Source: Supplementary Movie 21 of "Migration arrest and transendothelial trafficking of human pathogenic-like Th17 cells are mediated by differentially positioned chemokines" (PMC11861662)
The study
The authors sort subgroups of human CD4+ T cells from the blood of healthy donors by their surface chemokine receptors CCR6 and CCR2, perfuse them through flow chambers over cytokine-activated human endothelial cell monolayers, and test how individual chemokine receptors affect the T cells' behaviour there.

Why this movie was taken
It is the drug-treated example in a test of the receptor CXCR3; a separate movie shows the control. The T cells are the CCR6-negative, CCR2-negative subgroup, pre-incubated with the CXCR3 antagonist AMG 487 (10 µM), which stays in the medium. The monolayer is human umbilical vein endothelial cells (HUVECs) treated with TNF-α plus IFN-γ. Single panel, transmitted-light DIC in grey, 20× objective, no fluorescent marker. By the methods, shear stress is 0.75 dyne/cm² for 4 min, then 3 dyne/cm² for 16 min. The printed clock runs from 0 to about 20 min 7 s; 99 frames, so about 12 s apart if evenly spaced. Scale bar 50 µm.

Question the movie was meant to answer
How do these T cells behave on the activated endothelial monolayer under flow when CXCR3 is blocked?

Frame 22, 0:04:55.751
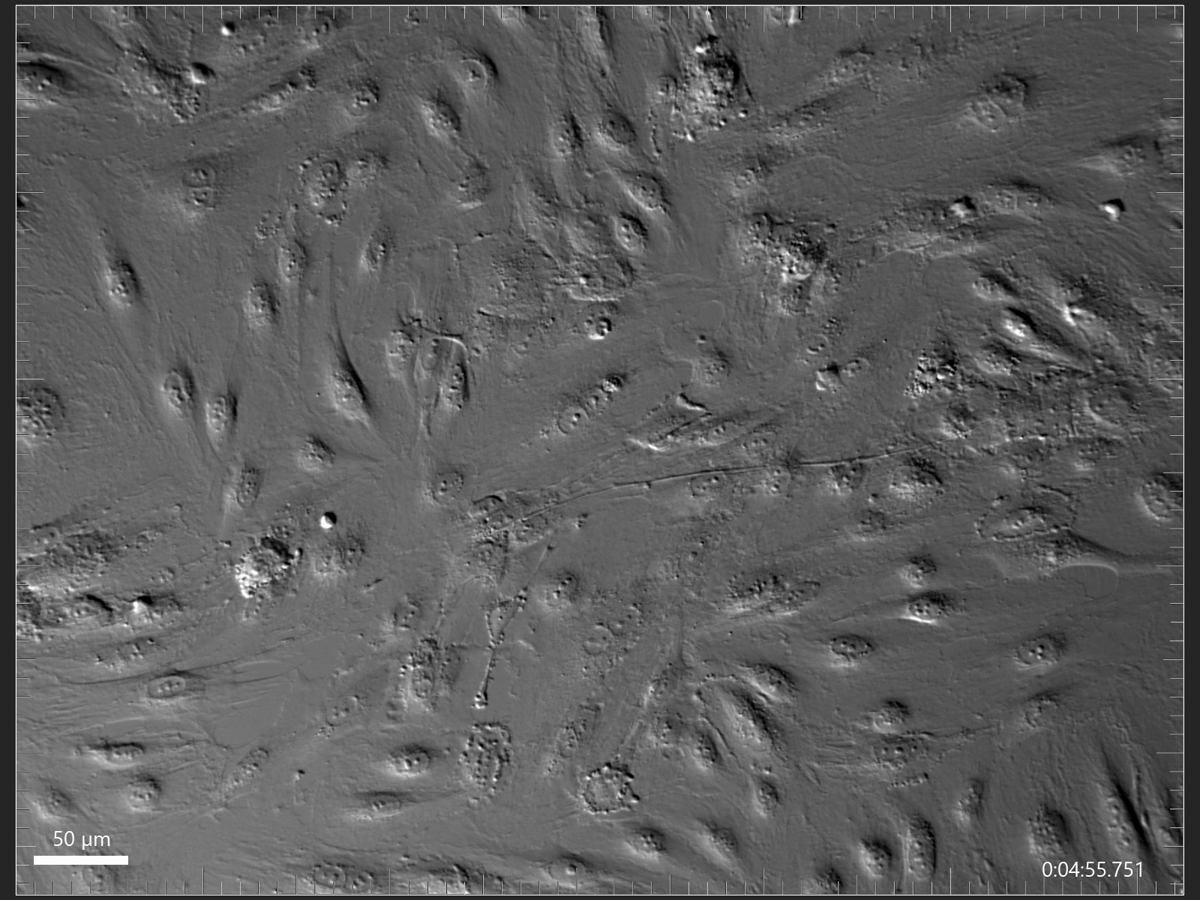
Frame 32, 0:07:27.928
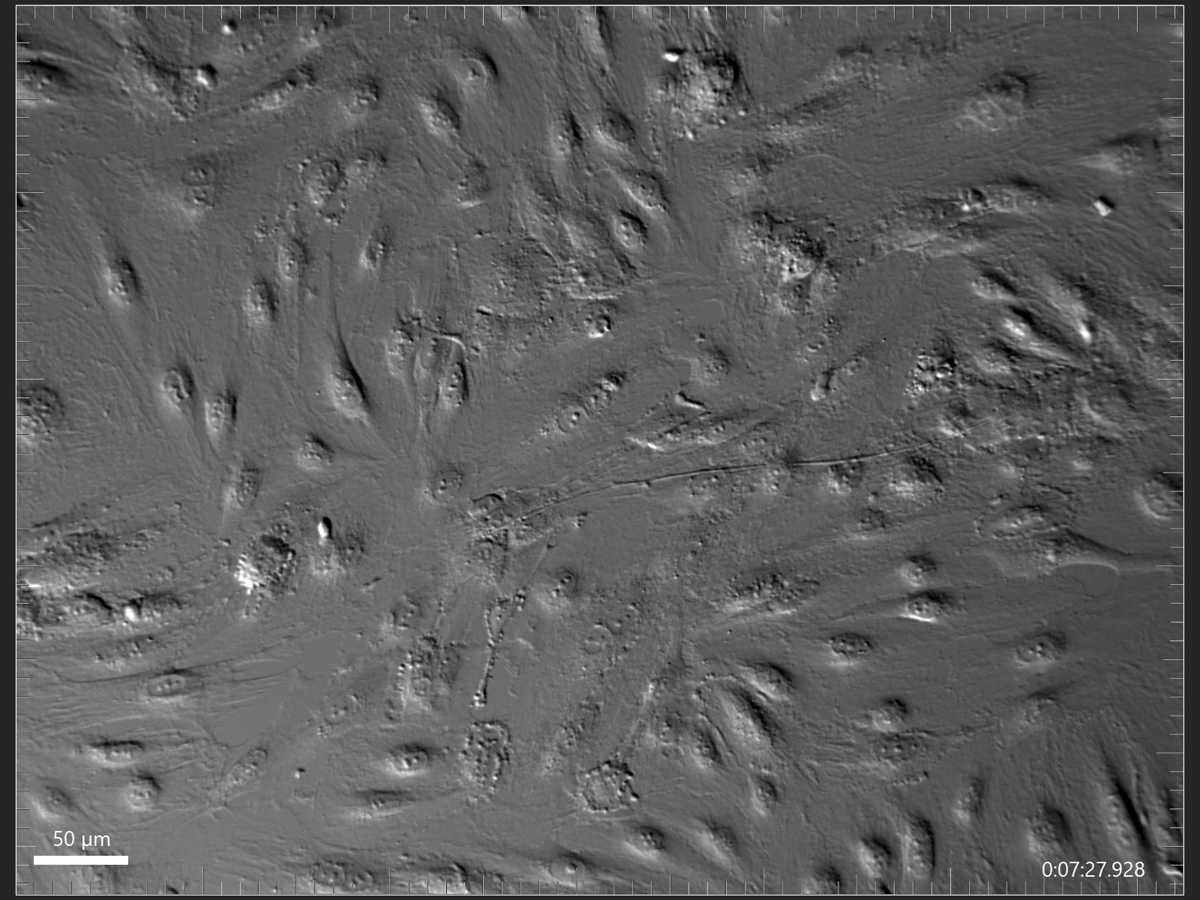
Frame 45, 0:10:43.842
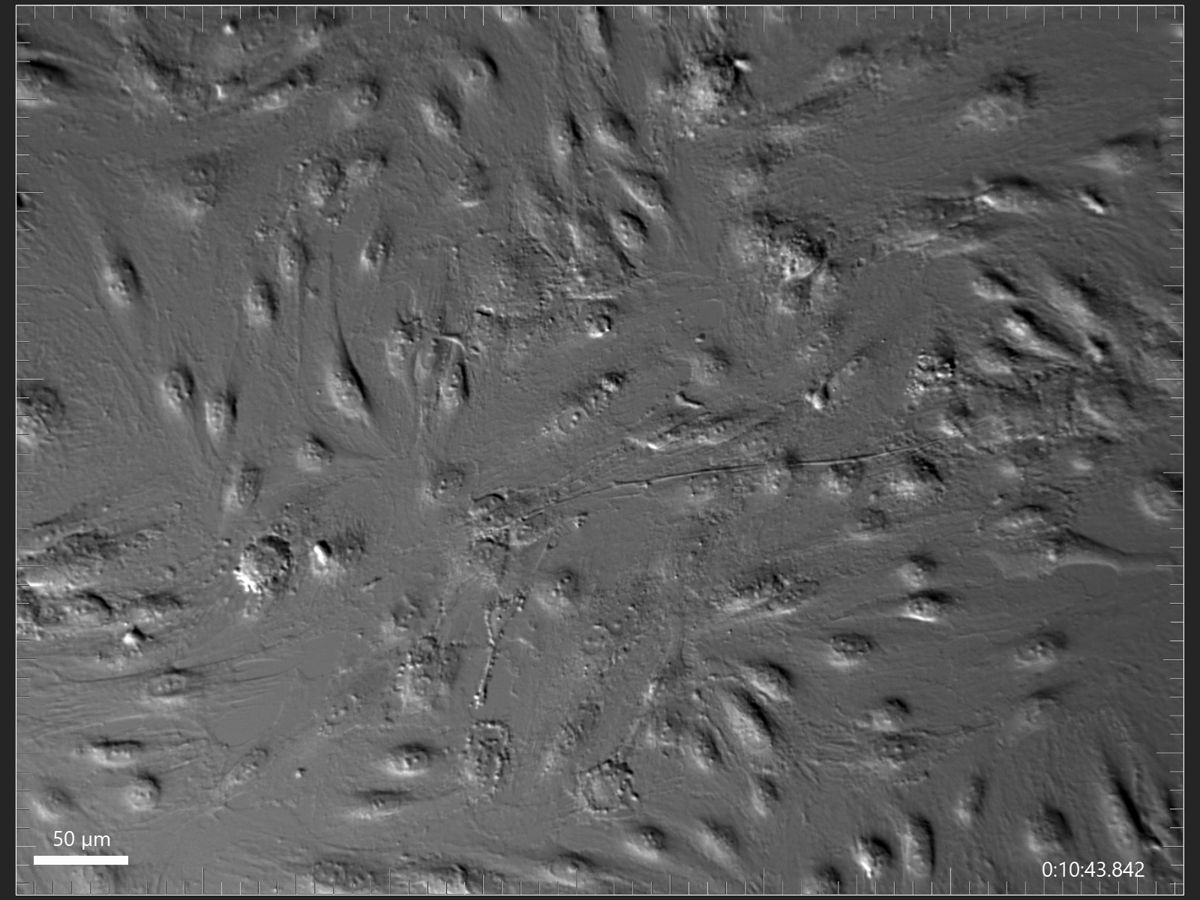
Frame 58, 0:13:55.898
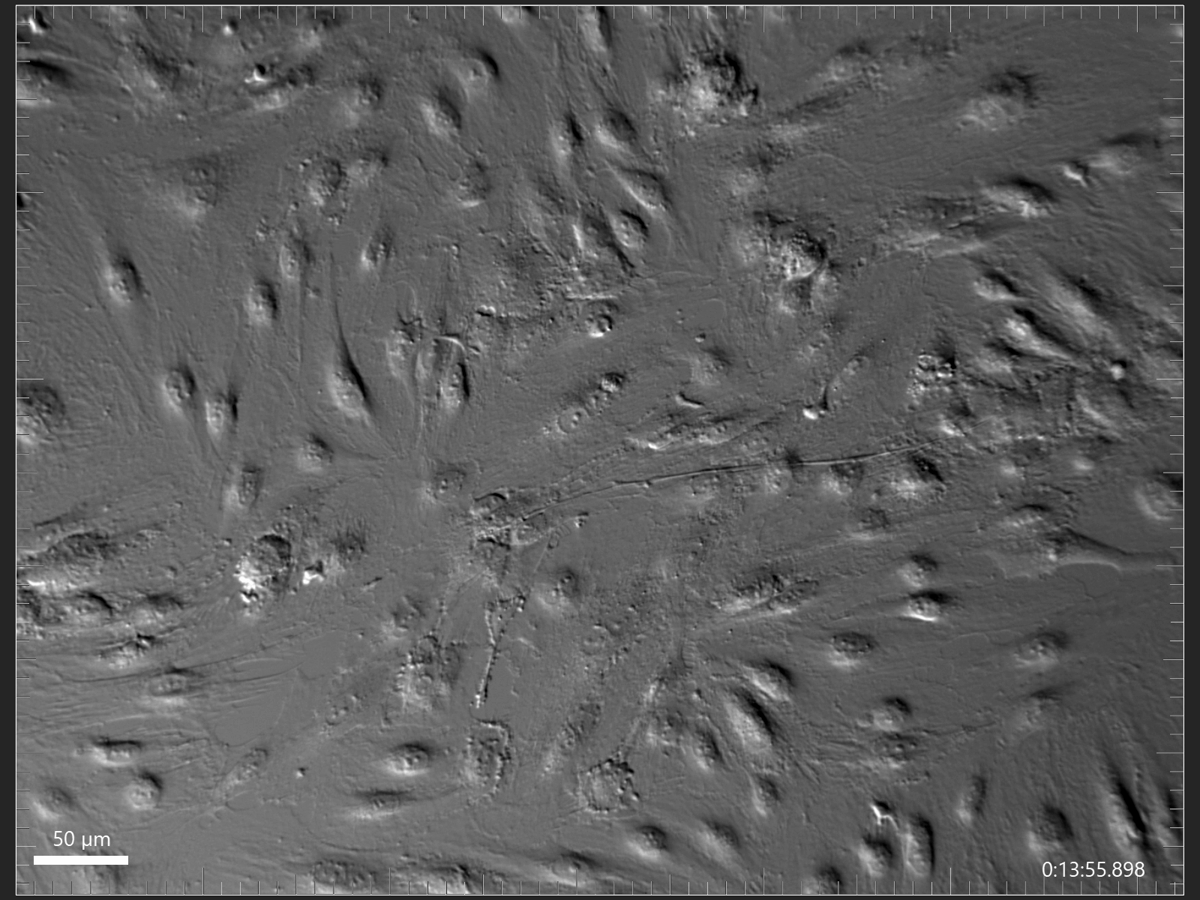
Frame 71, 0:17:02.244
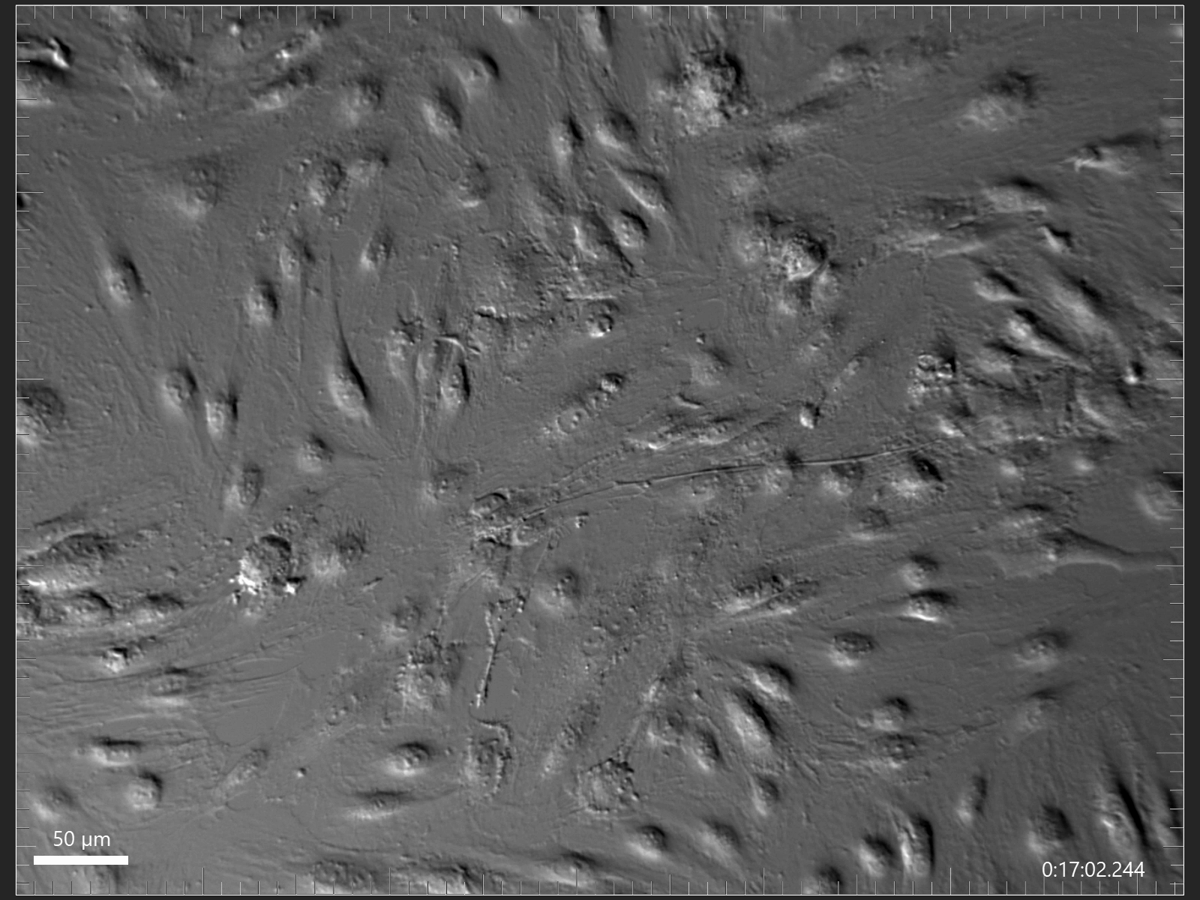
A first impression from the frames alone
A T cell passes along an endothelial nucleus while nearly invisible, then emerges at the other end as a faster, branched crawler. This T cell stays near one end of the nucleus through about frame 31. It then becomes hard to separate from the nuclear mound, with small bright corners first at one end (frames 37-45) and later at the other (frames 51-59). By about frame 65 it comes out distinct and elongated, and afterwards it crawls away and branches. A cell on top of the thick nuclear region might be expected to stand out, so long concealment while progressing along the nucleus fits a partly covered path under or against the nucleus. Apical spreading plus focus drift remains possible. If covered, the re-emergence would be a reversible, incomplete crossing and not a failure to start.

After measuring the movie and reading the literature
T cell crawls past an endothelial nucleus, dimmed
One T cell crawled along the mound of a blood-vessel cell's nucleus in about four minutes and lost about a third of its contrast without ever being lost from view; other T cells beside nuclei dim by as much, so the dimming alone cannot show that it went underneath.

The question is whether a T cell went under an endothelial nucleus and came back. The test that would settle it, z position, cannot be run on this movie.

What is seen, in one cell: it is parked left of the nucleus, forks at the left end, moves along the lower-right flank in frames 44-60, and is a distinct crawler by frame 65. Tracking shows a single cell, no step over 5.5 px. Its contrast range falls from 210 to 140 grey levels and returns to 192-212, measured against backgrounds without the cell. It is never nearly invisible: the lowest value, 130, is over four times the 95th percentile at places without T cells. It does not emerge faster: 7.1 µm/min along the nucleus, 6.6-7.4 afterwards.

Does dimming mean cover? In transmitted light an overlying transparent cell does not hide what is beneath it, so dimming means lower relief (established optics). One of two neighbours in the same movie dims as far at the end of another nucleus while visible throughout; the other does not dim. Three of three tracks chosen beside nuclei in Movies 20 and 23 dip and recover. One is an untreated cell of the same subgroup, so that example needs no CXCR3 block. None of these has a known depth, so they show that the sign is not specific, not that T1 was on top.

Evidence against my reading: pasting the cell's own profile onto the nucleus predicts more contrast than seen, so relief truly fell; its measured outline did not widen there, so flattening is inferred; and published T cells mostly avoid crossing over nuclei. Evidence against cover: the dark shadow, whose loss Song and colleagues used as the sign of being underneath, halves but stays; speed is unchanged; the nucleus ends where it began. Focus drift adds to the dimming but sharp frames still show it. I put exposed crawling at about 0.75 and reversible partial cover at about 0.15.

The source paper scores rolling, arrest and 'stepwise darkening' and plots zero transmigration for this subgroup with and without the drug. I found no mention of passage along nuclei in the passages read or supplements. T cells meeting, avoiding and sometimes crossing over endothelial nuclei under flow is published. This is an ordinary example.

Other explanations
1. Partial, reversible passage under or against the nucleus (first reader's), about 0.15. For: real loss of relief, halved then restored dark side, smaller outline; a DIC/IRM study uses loss of the dark shadow as the mark of being under endothelium (PMC4800500). Against: the shadow is reduced, not lost; T2 loses as much while visible; no lasting nuclear shift; speed unchanged; the paper plots zero TEM for this subgroup with and without drug, though brief partial entry might not be scored.

2. Focus drift as main cause, about 0.05. For: sharpness dips at frames 42-44, 48, 62. Against: frames 52 and 56-59 are sharp with range 132-183, mostly under 160; T3 does not dim.

3. Full TEM with later movement beneath the monolayer, about 0.05. For: late cells are flat and branched; contrast after exit (192) stays below the early rounded value (247). Against: dark side fully recovers.

4. Another cell emerged: under 0.01; unbroken track.

5. Clipping or compression: the nuclear shadow reaches 0 and block edges lie on the nucleus, but the paste test with clipping predicts little loss. Minor contributor.

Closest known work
Nearest: PMC4800500 (Song 2016; opened at keyword passages). Same: CD4 T cells crawling on and under endothelium under flow, in DIC; most avoid endothelial nuclei on control layers, and the fraction that cross over is measured; under control endothelium they mostly move around nuclei with little deformation. Differs: murine T blasts, lamin knockdown, z position checked by IRM, no CXCR3 block; passages read do not describe a reversed crossing.
PMC5321563 (Patten 2016; opened at keyword passages). Same: lymphocytes on TNF-α + IFN-γ endothelium under flow can be inside a cell, a pattern not seen by phase contrast. Differs: liver sinusoidal endothelium; less frequent in conventional endothelium, and IFN-γ did not promote it in HUVECs.
PMC5810271, PMC8167051: search openings only; subendothelial crawling and focal adhesions.
Search for reversed or abortive T-cell diapedesis: no match; one search is not proof of absence.
Left as new: nothing for the visible behaviour beyond one more example, with CXCR3 blocked. A reversible partial crossing would be new relative to what I read, but is not shown.

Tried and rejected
Focus drift as sole cause. Cell swap. Lasting nuclear displacement: none. 'Faster after emergence': equal speed. Nuclear relief and clipping as the mask: paste test explains little. Spreading shown by area: failed, area does not rise. 'All T cells dim together': rejected, T3 does not. Self-subtraction of slow cells by the moving background: tested with cell-free backgrounds, same result for T1 and T2; early T3 values (frames 22-34) are unusable because that cell was not properly tracked. Movie 23: two tracks merged after about frame 62, so one is dropped and the other used only to frame 55. Movie 22 not comparable.

